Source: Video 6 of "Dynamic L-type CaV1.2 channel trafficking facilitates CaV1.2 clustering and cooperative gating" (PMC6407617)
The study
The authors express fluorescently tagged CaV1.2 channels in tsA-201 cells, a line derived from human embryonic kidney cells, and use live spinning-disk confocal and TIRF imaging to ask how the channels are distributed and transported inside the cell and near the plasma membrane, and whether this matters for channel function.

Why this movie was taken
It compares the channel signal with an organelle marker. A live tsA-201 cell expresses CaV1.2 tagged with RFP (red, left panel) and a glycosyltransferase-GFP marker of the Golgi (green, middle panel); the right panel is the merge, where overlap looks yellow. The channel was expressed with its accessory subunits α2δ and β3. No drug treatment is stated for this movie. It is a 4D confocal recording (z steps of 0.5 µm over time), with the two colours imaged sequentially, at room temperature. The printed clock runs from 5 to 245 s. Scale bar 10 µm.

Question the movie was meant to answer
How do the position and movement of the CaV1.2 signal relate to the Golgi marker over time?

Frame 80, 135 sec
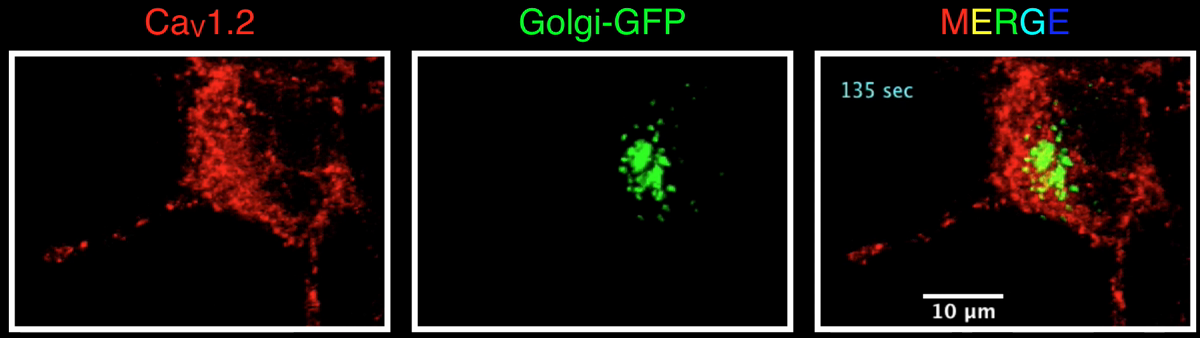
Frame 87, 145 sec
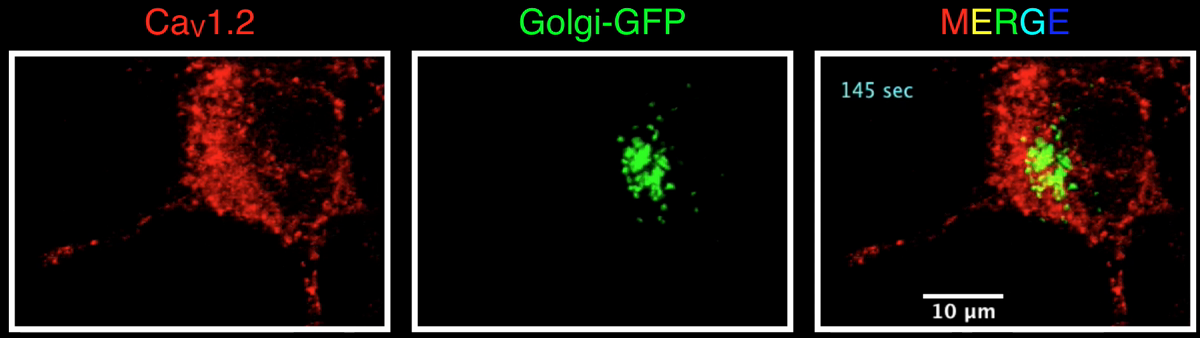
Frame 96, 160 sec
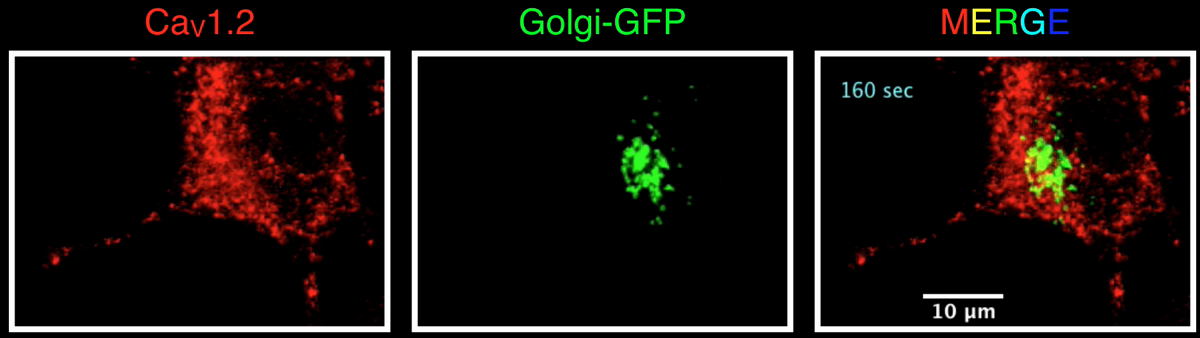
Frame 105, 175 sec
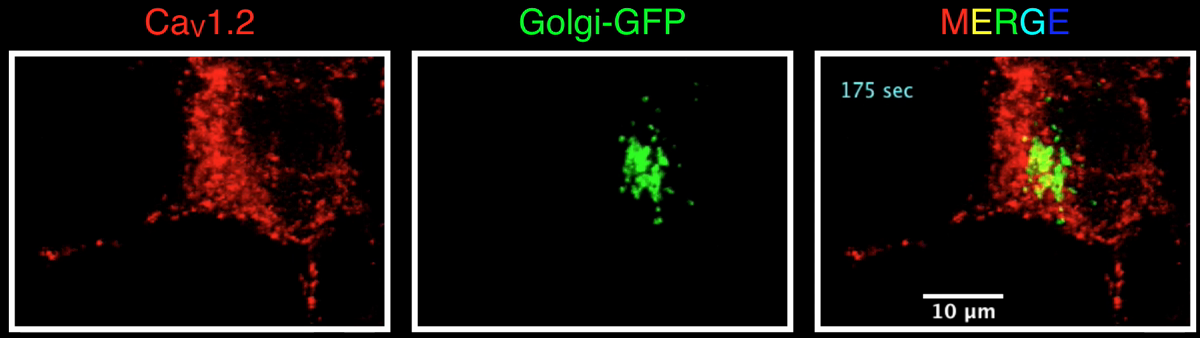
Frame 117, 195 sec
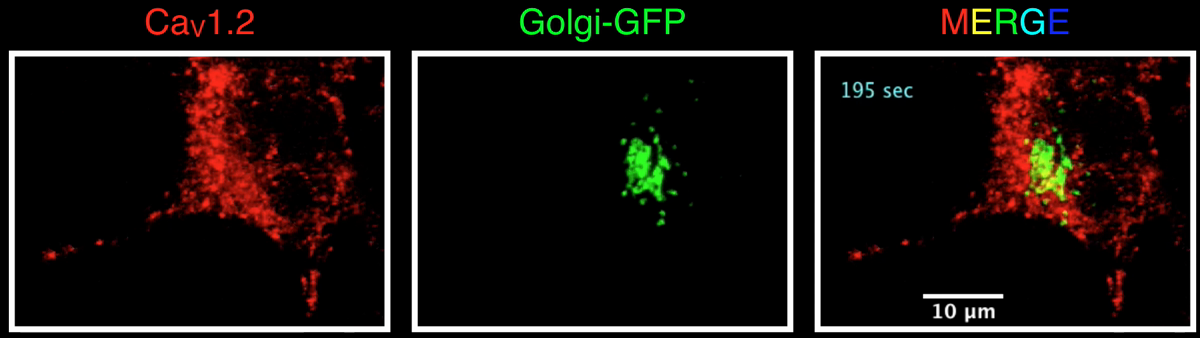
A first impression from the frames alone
A separated Golgi element remains beside the lobe and carries both CaV1.2 and Golgi enzyme for about 110 s. Seen in frames: after separating at about 125 s, the element stays within about 2 µm of the lobe. It shows clear two-marker overlap at most time points from 135 to 245 s, while surrounding channel rearranges every few seconds. Established: random vesicle crowding should give overlap that changes as fast as the crowd does. Inference: this may be a cargo-holding mini-stack, a pre-export domain, or a Golgi-derived body on a degradative route. It neither leaves nor rejoins, which is unusual for a carrier.

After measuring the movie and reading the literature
Lasting Golgi fragment overlaps channel crowd, probably chance
In one cell a small piece of Golgi stays beside the main Golgi for two minutes and looks channel-filled throughout, but most equally bright paths through that crowded patch look the same, so it is not shown to carry the channel.

Three tests that would settle shared membrane cannot be run here: z-resolved data, simultaneous colours and other organelle markers. The report concerns one fragment in one cell.

What is seen: a bump on the upper-left corner of the main Golgi lobe at 120 s is followed at 125 s by a separate green spot. It is found in 25 of 25 volumes to the end, 0.9-1.7 um from the lobe, moving 0.6 um net. Red at its position is bright in 25 of 25 volumes, mean 200 of 255. Panels refresh one frame out of step, so I used synchronised volumes.

Is that red its own? If so, averaging red images centred on the fragment should give a central spot. The nearest maximum is 0.64 um away, and the fragment sits on the shoulder of a broad CaV1.2 ridge. A red peak is close by in 4 of 25 volumes, against 5.3 for shifted paths. Lasting overlap is common in that crowd: 43 of 59 brightness-matched paths, and 59 of 199 dense paths, are bright in every volume, as are 35% of fixed dense-pool pixels. The vesicle pattern turns over, but the ridge persists, so the premise that chance overlap must flicker fails. Video 3 also has a lasting dense pool.

What goes the other way: full time-shuffling favoured the fragment (p = 0.001). But fragment and ridge edge drift left together, and it was the best of about 18 tracks. With shuffles limited to 30 s, 27 of 199 dense and 11 of 59 matched paths did as well. Its mean red is high, equalled by 7% of dense paths. Of four Golgi tracks of at least 110 s with mean red above 120, only this one stays bright throughout; the others lie in dimmer pool.

Sensitivity: a spot of 40 units added to matched paths was detected in 22 of 25, one of 20 units in 11 of 25. A weak load therefore remains possible.

Staying put is not unusual: seven automatic Golgi tracks last at least 120 s, this one included. Those outside the pool show little red, against bleed-through.

The paper reports apparent colocalisation at the Golgi and red-only structures at the periphery; its Fig. S3 image could not be opened. Dynamic linking and unlinking of Golgi stacks is established. Inferred: chance overlap. Untested: mini-stack, pre-export or degradative identity, and whether the separation is fission.

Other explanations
1) Fragment holding a weak CaV1.2 load under the crowd: about 20%. For: the points listed against the best explanation. Against: no red spot. Power check: a spot of 40 units added to 25 matched shifted paths exceeded the 95% control limit in 22 of 25; one of 20 units in only 11 of 25. So a load well above 40 units is unlikely; 20 or less cannot be excluded.
2) Pre-export domain or degradative body: about 3%, untested; no TGN, COPII or lysosome marker.
3) GFP bleed-through into red: about 1%. Six isolated green tracks outside the pool show mean red only 21-59, most with negative local contrast; Methods: sequential imaging with dual bandpass.
4) Codec or panel stagger: about 1%. Panels are one frame out of step, but separate synchronised panels still show the red.
Separately, 'separation' at 120-125 s may be a projected overlap ending rather than fission; not testable here.

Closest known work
Nearest: PMC6407617 (opened, source): apparent overlap of the same two markers at the Golgi; left over is only the following of one element for 120 s, and that does not show cargo. PMC6713163 (opened in part, review): modular Golgi with stacks dynamically linked and unlinked; same kind of Golgi behaviour, no CaV1.2. PMC7290758 (opened in part): live 3D Golgi ribbon rearrangements in RPE1 cells at 20 s-6 min intervals; no cargo. PMC3787390 (opened in part): Golgi enzymes and cargo exchanged between separated Golgi in fused cells, so both in one separated Golgi body is expected in principle; different setting. PMC3984138 (opened in part): association errors from non-simultaneous two-colour live imaging; method only. PMC9102599 (abstract only): mini-stacks as ribbon units. None of these reports a CaV1.2-holding Golgi fragment.

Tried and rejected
Plain time-shuffle (p = 0.001): confounded by slow drift, best of about 18 tracks. Drift-limited gain: 27 of 199 dense and 11 of 59 matched paths as high. My earlier statement that a 20-unit spot would stand out clearly came from the confounded shuffle; with the fair test it is found in 11 of 25. Within-patch red-green correlation: scattered, -0.26 to 0.64. Local red prominence: positive in 88% of volumes, equalled or beaten by 29% of 69 dense paths, 9% of all shifts. Bleaching: mean red 22.0 to 23.5, green 4.41 to 4.26. Red and merge panels align within 0.2 px. Crowd turnover: local red pattern correlation 0.60 at 5 s, 0.50 at 10 s, 0.23 at 30 s, so vesicle pattern does change, while the ridge persists. Golgi tracks are automatic nearest-neighbour links and may swap identity.

